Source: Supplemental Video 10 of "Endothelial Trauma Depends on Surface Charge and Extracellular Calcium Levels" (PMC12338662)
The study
The authors expose endothelial cells to extracellular histones, positively charged proteins released into blood in trauma and sepsis, and test how the cells' calcium and plasma membrane respond, and whether calcium channels, extracellular calcium or membrane surface charge matter.

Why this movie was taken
It is an additional example of live membrane imaging of cultured human endothelial cells (EA.hy926 line) given histones (50 µg/mL in the methods; not stated for this file). The membrane dye FM1–43 fluoresces when inserted in lipid bilayers. It normally does not cross an intact plasma membrane; in damaged or permeabilised cells it can reach internal membranes. Single view of the cell layer, shown tilted in perspective; colours appear to run from dark blue (low signal) through green to white (high), but no key is given. The caption states a 30 minute recording played at 96x. No clock or scale bar is visible; the time of histone addition and the calcium level are not stated for this file.

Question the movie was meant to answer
How do the shape, movement and dye staining of endothelial cell membranes behave during histone exposure, and do cells in the field behave alike?

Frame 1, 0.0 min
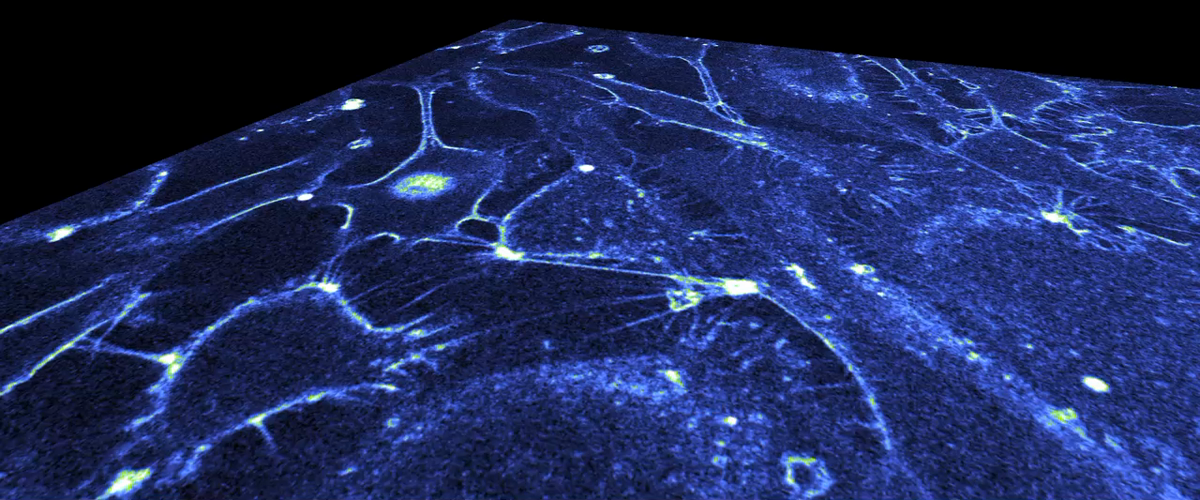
These are EA.hy926 endothelial cells, a human line that models the vessel lining, spread as a thin sheet. Each cell's plasma membrane is a lipid barrier that holds calcium about ten-thousand-fold lower inside than outside, and its outer face carries net negative charge. Histones are strongly cationic, so they can bind that surface; other work links this to calcium entry and membrane permeabilisation (PMC7461478). FM1-43 tests the barrier: it lights up in lipid but cannot readily cross an intact bilayer, so it should stay at the surface unless it is endocytosed, the membrane is breached, or it slips through open large-pore cation channels, as it does in sensory neurons (PMC1779769).

Most cells are still excluding the dye: FM1-43 traces thin borders and leaves the interiors dim. The cells hold one another through long, taut edges that meet at bright nodes, where membrane is probably folded or overlapping, and they extend fine filopodia or retraction fibres across narrow gaps. Scattered puncta and small rings are probably endosomes, ruffles or shed vesicles, and the faint haze over some cell bodies could be internalised dye or surface membrane caught in the focal plane. The cells already differ: one contains a bright oval patch, possibly a nucleus or internal membranes reached by dye in an already damaged cell. Because the time of histone addition is unknown, this may not be an untreated baseline.

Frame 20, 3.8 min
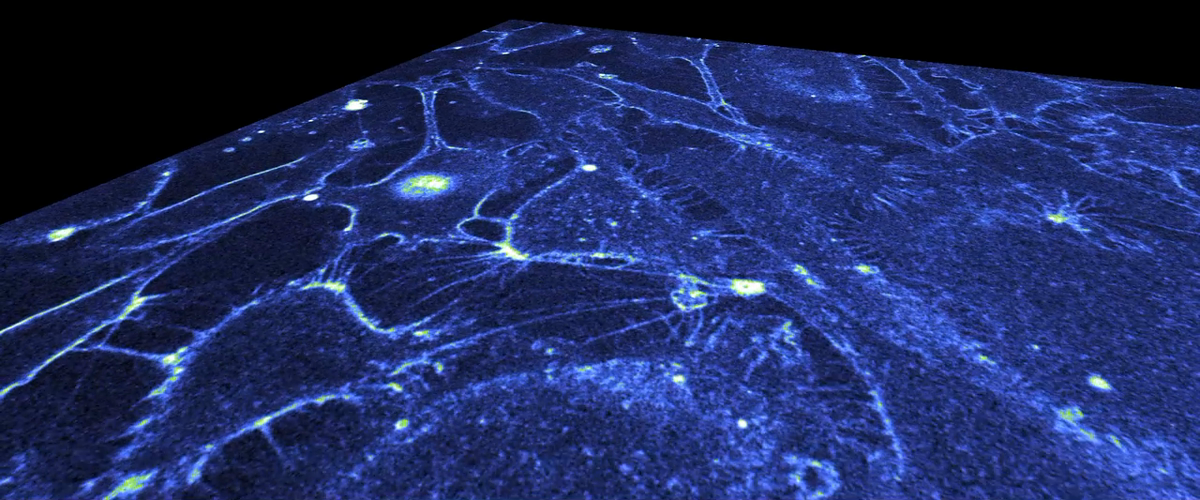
The endothelial cells are remodelling their edges while most still keep FM1-43 out of their depths. At several nodes short fibres now fan out more clearly, and the taut strand between the two central nodes has loosened into a looped line. These could be retraction fibres left as actomyosin pulls the margin back, as calcium entry would favour, but ordinary edge turnover would look similar. A curled membrane fold beside the larger central node appears by about 1 min, peaks near 2 min and then fades, so at least that cell can still drive actin-based ruffling.

Across many cell bodies the faint haze rises slightly as some borders and the star-shaped contact dim. This could be dye settling into the broad cell surface, early uptake or a small focus shift; it is not the strong internal staining expected of a gross breach. The cell with the bright oval is little changed, and no neighbour has joined it.

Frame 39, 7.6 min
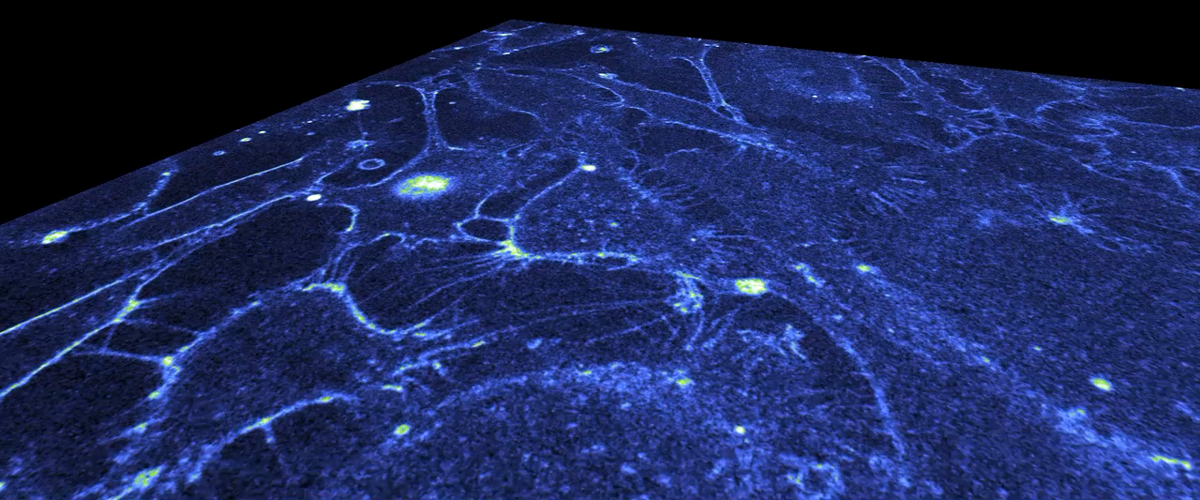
The barrier still holds in most endothelial cells. The haze has slipped back slightly over the cells on the far side of the sheet and holds level in the foreground cell and around the oval-stained cell; nowhere does it build. A dye-permeable cell should keep gaining signal as FM1-43 reaches its internal membranes, so early uptake is unlikely, and surface dye, focus or bleaching explains the haze better. The cell with the bright oval remains the lone exception, and its stain has not clearly spread.

Membrane changes are local. Beside that cell, a thin-walled ring with a dark centre arrives at full size between 4.2 and 4.4 min, shifts by roughly a quarter of its width over the next few minutes and does not grow. A vesicle that has settled or is loosely tethered fits this better than a bleb, which should swell from a fixed point on the cell. A bright fold or membrane deposit also appears along a nearer cell border by 5.6 min and stays. The foreground cell keeps throwing up short curled folds that change shape within a minute, so its cortex is still actively ruffling. Near the larger central node, the looped membrane becomes a more compact tangle and some long fibres fade, probably through continued edge retraction and turnover; no broad gap opens.

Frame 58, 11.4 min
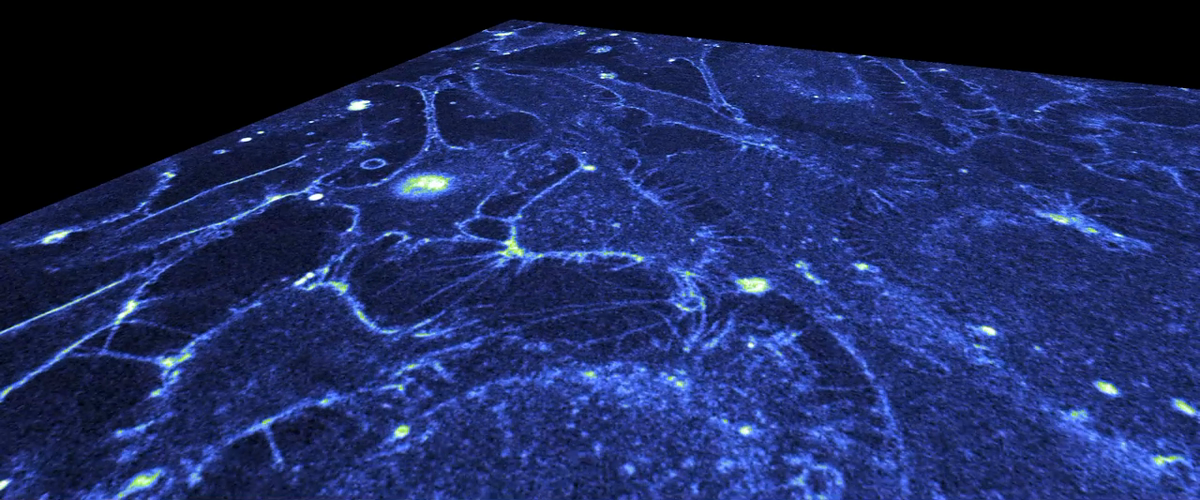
Most endothelial cells still exclude FM1-43 from their depths, and the stained oval cell remains the exception. The neighbouring ring has come to rest without changing size, as a settled vesicle would.

Membrane is instead rearranging at the cells' edges and surfaces. The isolated star-shaped contact stretches into an elongated, brighter band within the first minute and holds that shape, probably as membrane folds along a shifting edge. Compact bright patches appear farther along this side of the sheet, one by about 9.4 min and another near 10.8 min, and both remain. Folding, clustered vesicles or settled membrane debris could each produce them; histone-driven clustering is possible but untested here.

The foreground cell's branched folds disperse into a granular texture around 9.6 min, then re-form, so its surface is still mobile. Fine fibres cross the dark strip between this texture and the curved border more distinctly, consistent with retraction under adhesion. Its modest extra haze lacks the bright internal staining expected of a breach.

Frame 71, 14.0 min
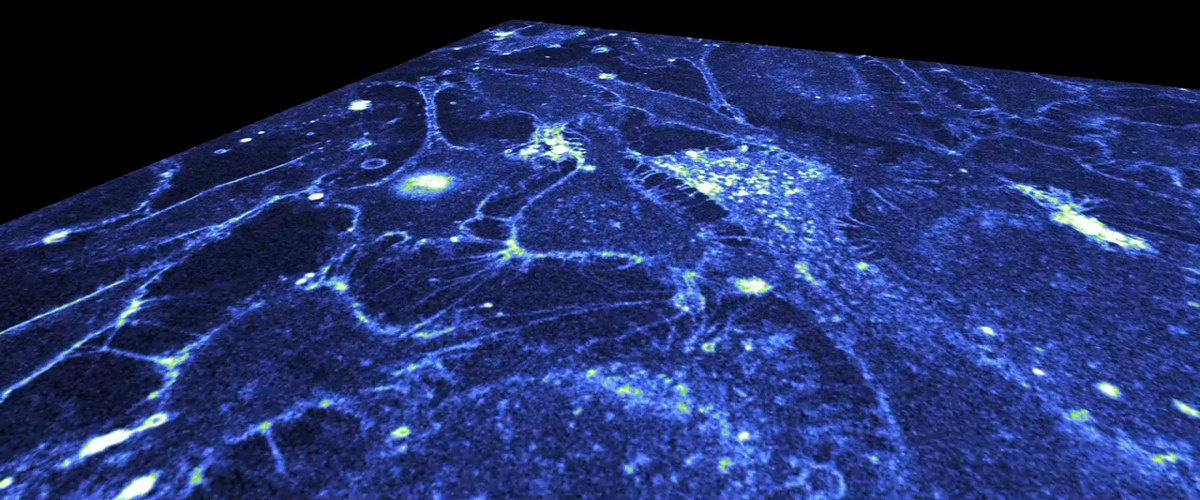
The barrier may now be failing in one cell. The broad cell behind the compact membrane tangle gains FM1-43 first at a small focus beside its fibre-lined edge near 12.6 min. Bright grains then spread across its body within about a minute; they stop sharply at its side margins but fade gradually toward its narrowing end, where an advancing front is just arriving. This directional, cell-confined rise fits dye entering at a local lesion and partitioning into internal membranes such as ER and vesicles. Dye passing through opened cation channels, a calcium-driven burst of endocytosis or surface-membrane clustering could also look granular, and calcium is not measured here.

Other sites change separately, two of them first. The elongated band brightens sharply from 11.8 min, a cluster appears beside the upper node at 12.2 min and expands, and a foreground edge patch lights up near 13.6 min. These are probably local folding or uptake, possibly early injury.

Immediate neighbours stay dim, so susceptibility differs between cells despite shared medium. The oval-stained cell is little changed and no longer the lone exception.

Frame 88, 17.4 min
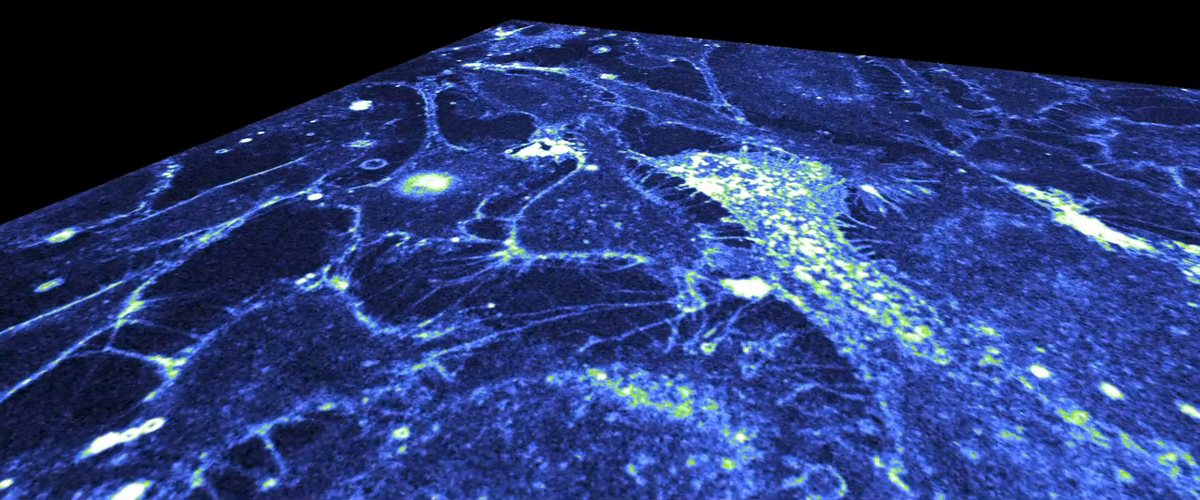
The injured cell keeps loading FM1-43, and the dye now runs down its narrowing arm. The bright grains reach the arm's near end by about 15.2 min and advance steadily along it until about 16.8 min; then the front slows while the stain behind it intensifies. Grains linking into a mesh, filling over minutes, fit dye that entered at one site and creeps through ER and vesicle membranes, slowed by binding. Calcium waves usually cross a cell in seconds, so calcium-triggered endocytosis alone fits less well.

The cell holds its outline while it fills: fibres along its far margin brighten from about 14.2 min, yet the margin itself barely moves, so dye is probably revealing existing tethers rather than marking strong contraction. Farther back, a slender spindle along another border lights up abruptly at 15.2 min and intensifies over two minutes, a separate site of membrane folding or dye entry. The cluster by the upper node becomes denser and the elongated band lengthens by 16.2 min, but both remain local. Scattered grains also begin to show in the foreground beyond the arm by about 17 min, whereas the broad neighbour on the arm's far side gains only slight haze, so strong loading is still confined to a few places.

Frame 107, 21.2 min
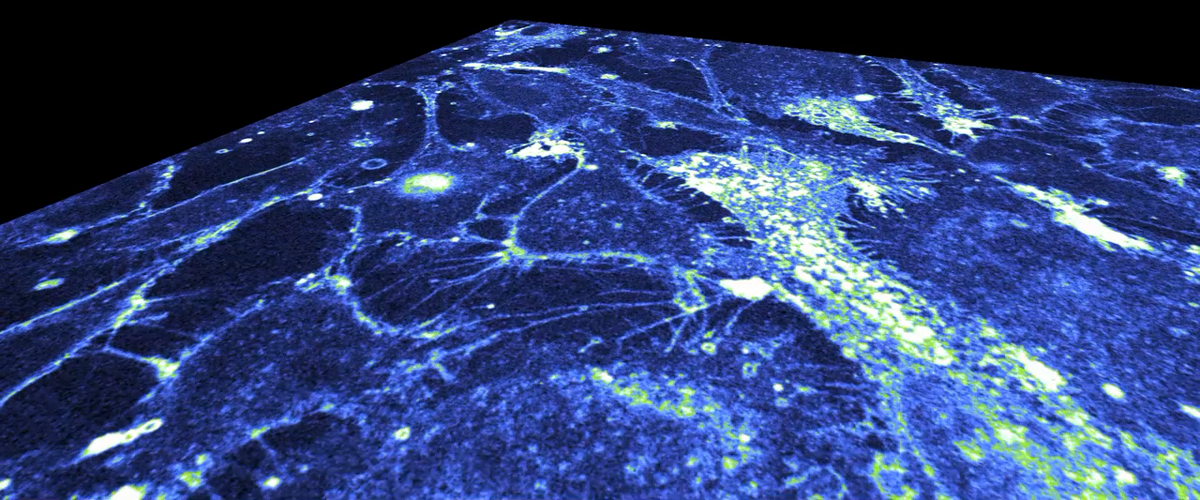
Barrier failure is now reaching more endothelial cells, each on its own schedule. Beyond the first injured cell, a tapered cell gains faint FM1-43 grains by about 18.6 min, which sharpen into a mesh around dark, rounded spaces by 20.6 min. That network fits dye in ER or other internal membranes surrounding unstained organelles or vacuoles, though endocytosis could contribute. A patch near this cell brightens first, by 18.0 min, then becomes star-shaped with grains and fibres behind it, probably another local injury or membrane clustering.

In the foreground, the scattered grains beyond the first cell's arm keep intensifying and are well developed by about 19 min, while the strip between them and the arm fills slightly later, by about 20 to 21 min. This hints at a second entry site rather than simple advance of the old front, but the lag is under a minute, and whether these grains belong to the arm's cell or its neighbour is unclear. The fan of fibres beside the first cell thickens and gains ring-like beads, probably fibre membrane breaking into vesicles. Most cells on the oval-stained cell's side remain dim, so proximity alone does not explain susceptibility.

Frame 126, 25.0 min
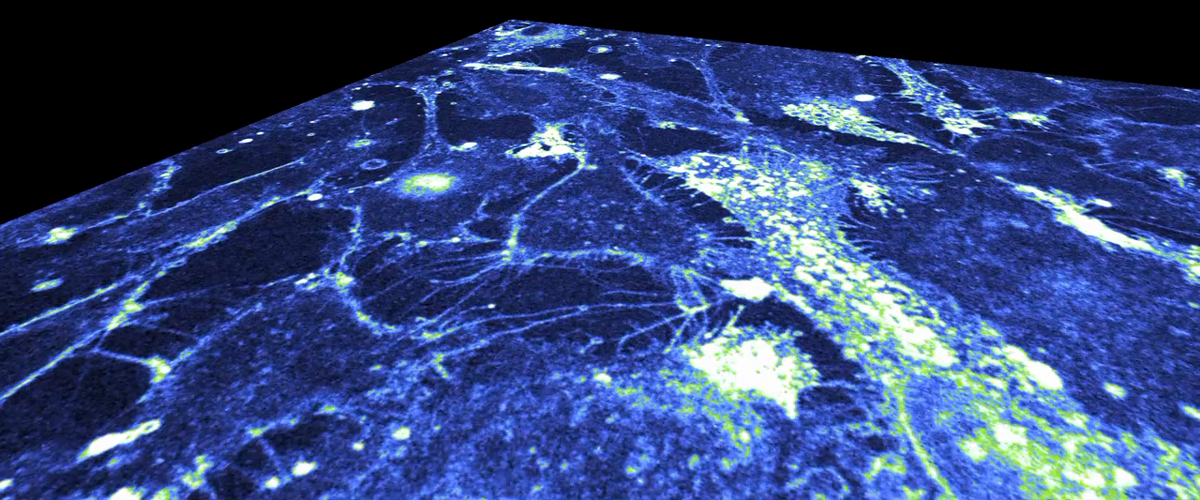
A new local injury response develops in the foreground cell, along its edge facing the injured cell's arm. Between 21.2 and 21.8 min, a granular haze fills the thin sheet around a few small rings, out to a margin that has not moved; the dark strip beyond it keeps its width and stands out because the cell edge is now stained. Rings and grains there merge into a dense, ragged FM1-43 mass that grows fast until about 24 min and then stops. A local breach loading internal membranes, or a burst of exocytosis and endocytosis during repair, could produce this; crumpled surface membrane could contribute. The stain spreads only a short way inward and no front crosses the rest of this broad cell, unlike in the first injured cell.

That first cell's body has been steady since about 16 min, but its arm keeps loading. In the tapered cell the fine mesh gives way to thick-walled, rounded rings by about 25 min. Its internal membranes are probably rounding up into vesicles or swollen vacuoles; in neurons the ER fragments into vesicles within minutes of calcium-channel stimulation (PMC2668765). Behind the distant star-shaped patch, grains and fibres fill in more strongly, consistent with another cell loading. The oval-stained cell's side remains mostly dim.

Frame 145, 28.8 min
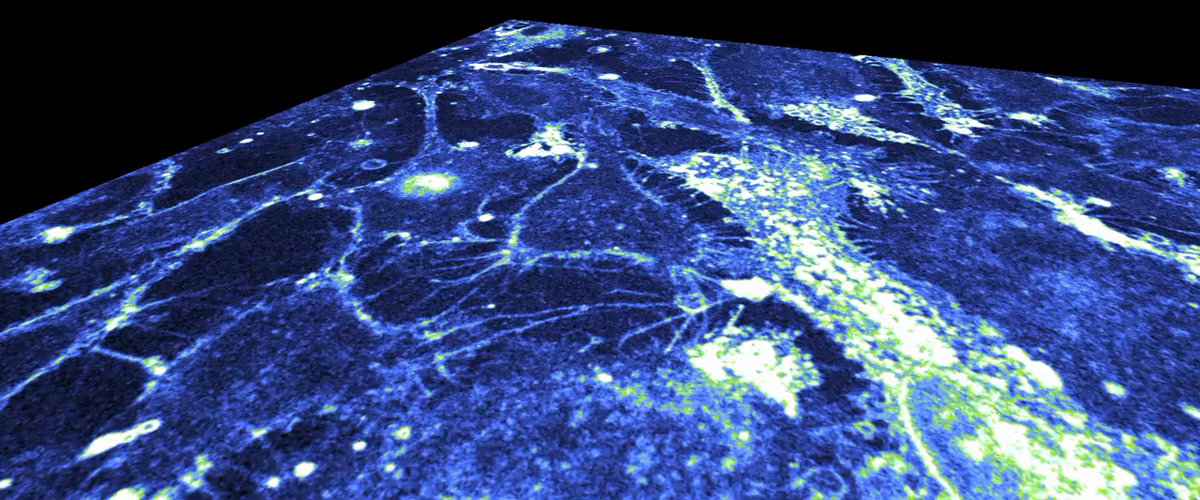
Membrane injury is still reaching new sites, but most of the sheet has not visibly lost its barrier. Farther back, a slender cell process, until now outlined only by its paired borders, fills with FM1-43 grains. The stain starts partway along at about 26.6 min and extends toward the node at its end by about 28.4 min, while fine side fibres stand out. A directional fill inside a narrow process resembles the first injured cell on a smaller scale, so dye entry is probable, though membrane folding could add to it. On the previously quiet side, a lone ring-like spot becomes a small cluster by 26.8 min and then holds, probably local vesicles or folded membrane, while borders and tethers there stay intact.

The first injured cell's arm and the foreground region beyond it grow denser; dye is probably still partitioning into internal membranes there. The ragged foreground mass shrinks by about 15% and the haze behind it stays level, which favours a contained response over an unsealed breach. Beside the mass, from about 27 min, the fine membrane and tethers at the lower end of the dark strip clear, so this edge is probably withdrawing locally now. The tapered cell keeps its rounded rings. Shared medium therefore still yields very unequal injury.

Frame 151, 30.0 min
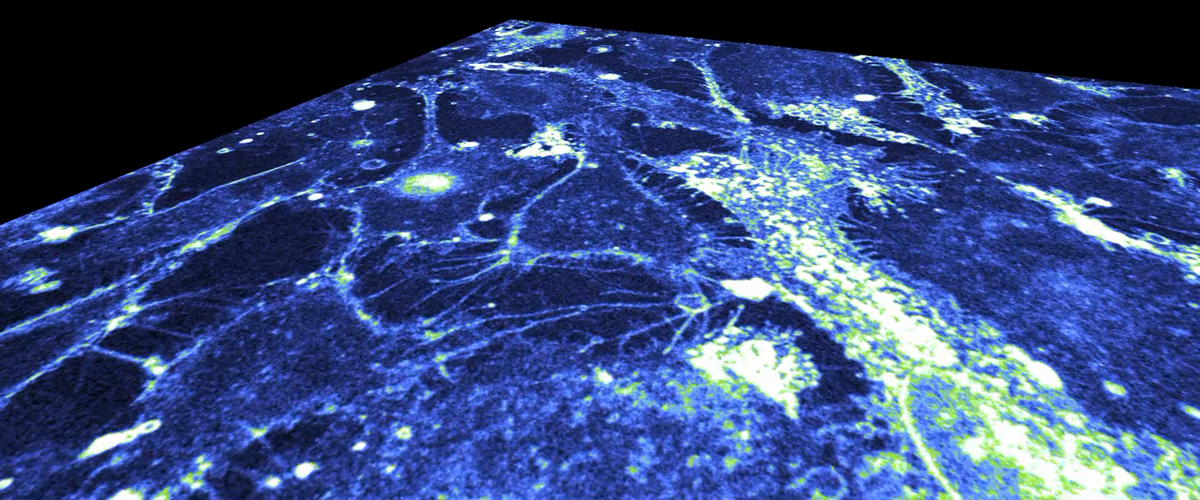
The endothelial sheet changes little in this last minute: no new cell fills with FM1-43, and the broad cell between the elongated band and the injured cell's arm keeps only a diffuse, fluctuating haze, so its barrier probably still holds despite a heavily stained neighbour. The injured cell keeps its dense internal mesh without a visible advancing front. Its membranes may be nearing dye equilibrium, although display saturation could hide further loading. The ragged foreground mass also holds its size, still favouring local membrane accumulation. Only fine edge remodelling continues: fibres at the node beside that mass reshape into a small loop, while most tethers stay attached.

Over the recording, injury therefore looks stepwise and cell-specific, with a few cells loading strongly, others changing only at edges, and many still excluding dye. Differences in histone binding, calcium entry or repair could explain this, but none is measured here. Without an untreated control, this file alone cannot assign the cause to histones.

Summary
Endothelial cells keep calcium and most solutes out with a plasma membrane whose negatively charged face can bind cationic histones. FM1-43 reports that barrier, staying at the surface unless it is endocytosed, the membrane is breached, or it passes through large-pore cation channels (PMC1779769). For the first 11 minutes most cells exclude it; only edges, folds and tethers remodel, and one cell has a stable stained oval. From about 12.6 min, one broad cell loads from a focus beside its edge. Bright grains cross its body by 14.0 min, run down its arm by 16.8 min and link into a mesh, fitting dye entering locally and partitioning into internal membranes. The foreground region beyond the arm (from about 17 min), a tapered cell (18.6–20.6 min) and a slender process (26.6–28.4 min) follow. In the tapered cell the mesh later becomes thick-walled rings, probably internal membranes rounding up. Other responses stay local, such as the ragged foreground mass (21.4–24 min). By 30.0 min loading has slowed, most tethers still hold, and many cells remain dim.

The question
The movie answers this partly. The cells clearly do not behave alike: at 7.6 min nearly all exclude FM1-43, whereas by 17.4 min one is densely stained beside dim neighbours, and at 25.0 and 30.0 min a few are loaded, others changed only at edges, and many little altered. Edges fold, bead and keep their fibres, and one withdraws locally after 27 min, yet no broad gap opens and cells largely keep their outlines and positions. Staining rises in delayed, cell-specific steps; another histone recording from this study (Supplemental Video 11) also shows cells loading unequally, there with large blebs that are not evident here. The movie cannot show that histones cause this, because their addition time and an untreated control are missing. Nor can FM1-43 alone separate permeabilisation from channel passage, endocytosis or membrane clustering.

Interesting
1. Dye crosses the first injured cell as a front from one side (12.6–16.8 min), suggesting a local entry site. The direction is clear; a breach is probable, but opened cation channels could also admit the dye. Imaging FM1-43 with a calcium indicator and an impermeant nuclear dye, with channel block or endocytosis inhibition, would test it.

2. The ragged foreground mass forms behind an edge that stays in place, stops growing by about 24 min, then shrinks by some 15–20% while the haze behind it stays level. It could be crumpled membrane or a contained, repaired injury. Confidence in repair is low. Adding a second-colour impermeant dye after the plateau would test resealing, and labelled annexins or ESCRT-III would show repair machinery.

3. Strongly loaded cells adjoin cells that remain dim, so susceptibility may depend on histone binding, surface charge, calcium entry or repair capacity. The difference is clear, its cause unknown. Fluorescent histones imaged with calcium and FM1-43 in the same cells could show which predicts loading.

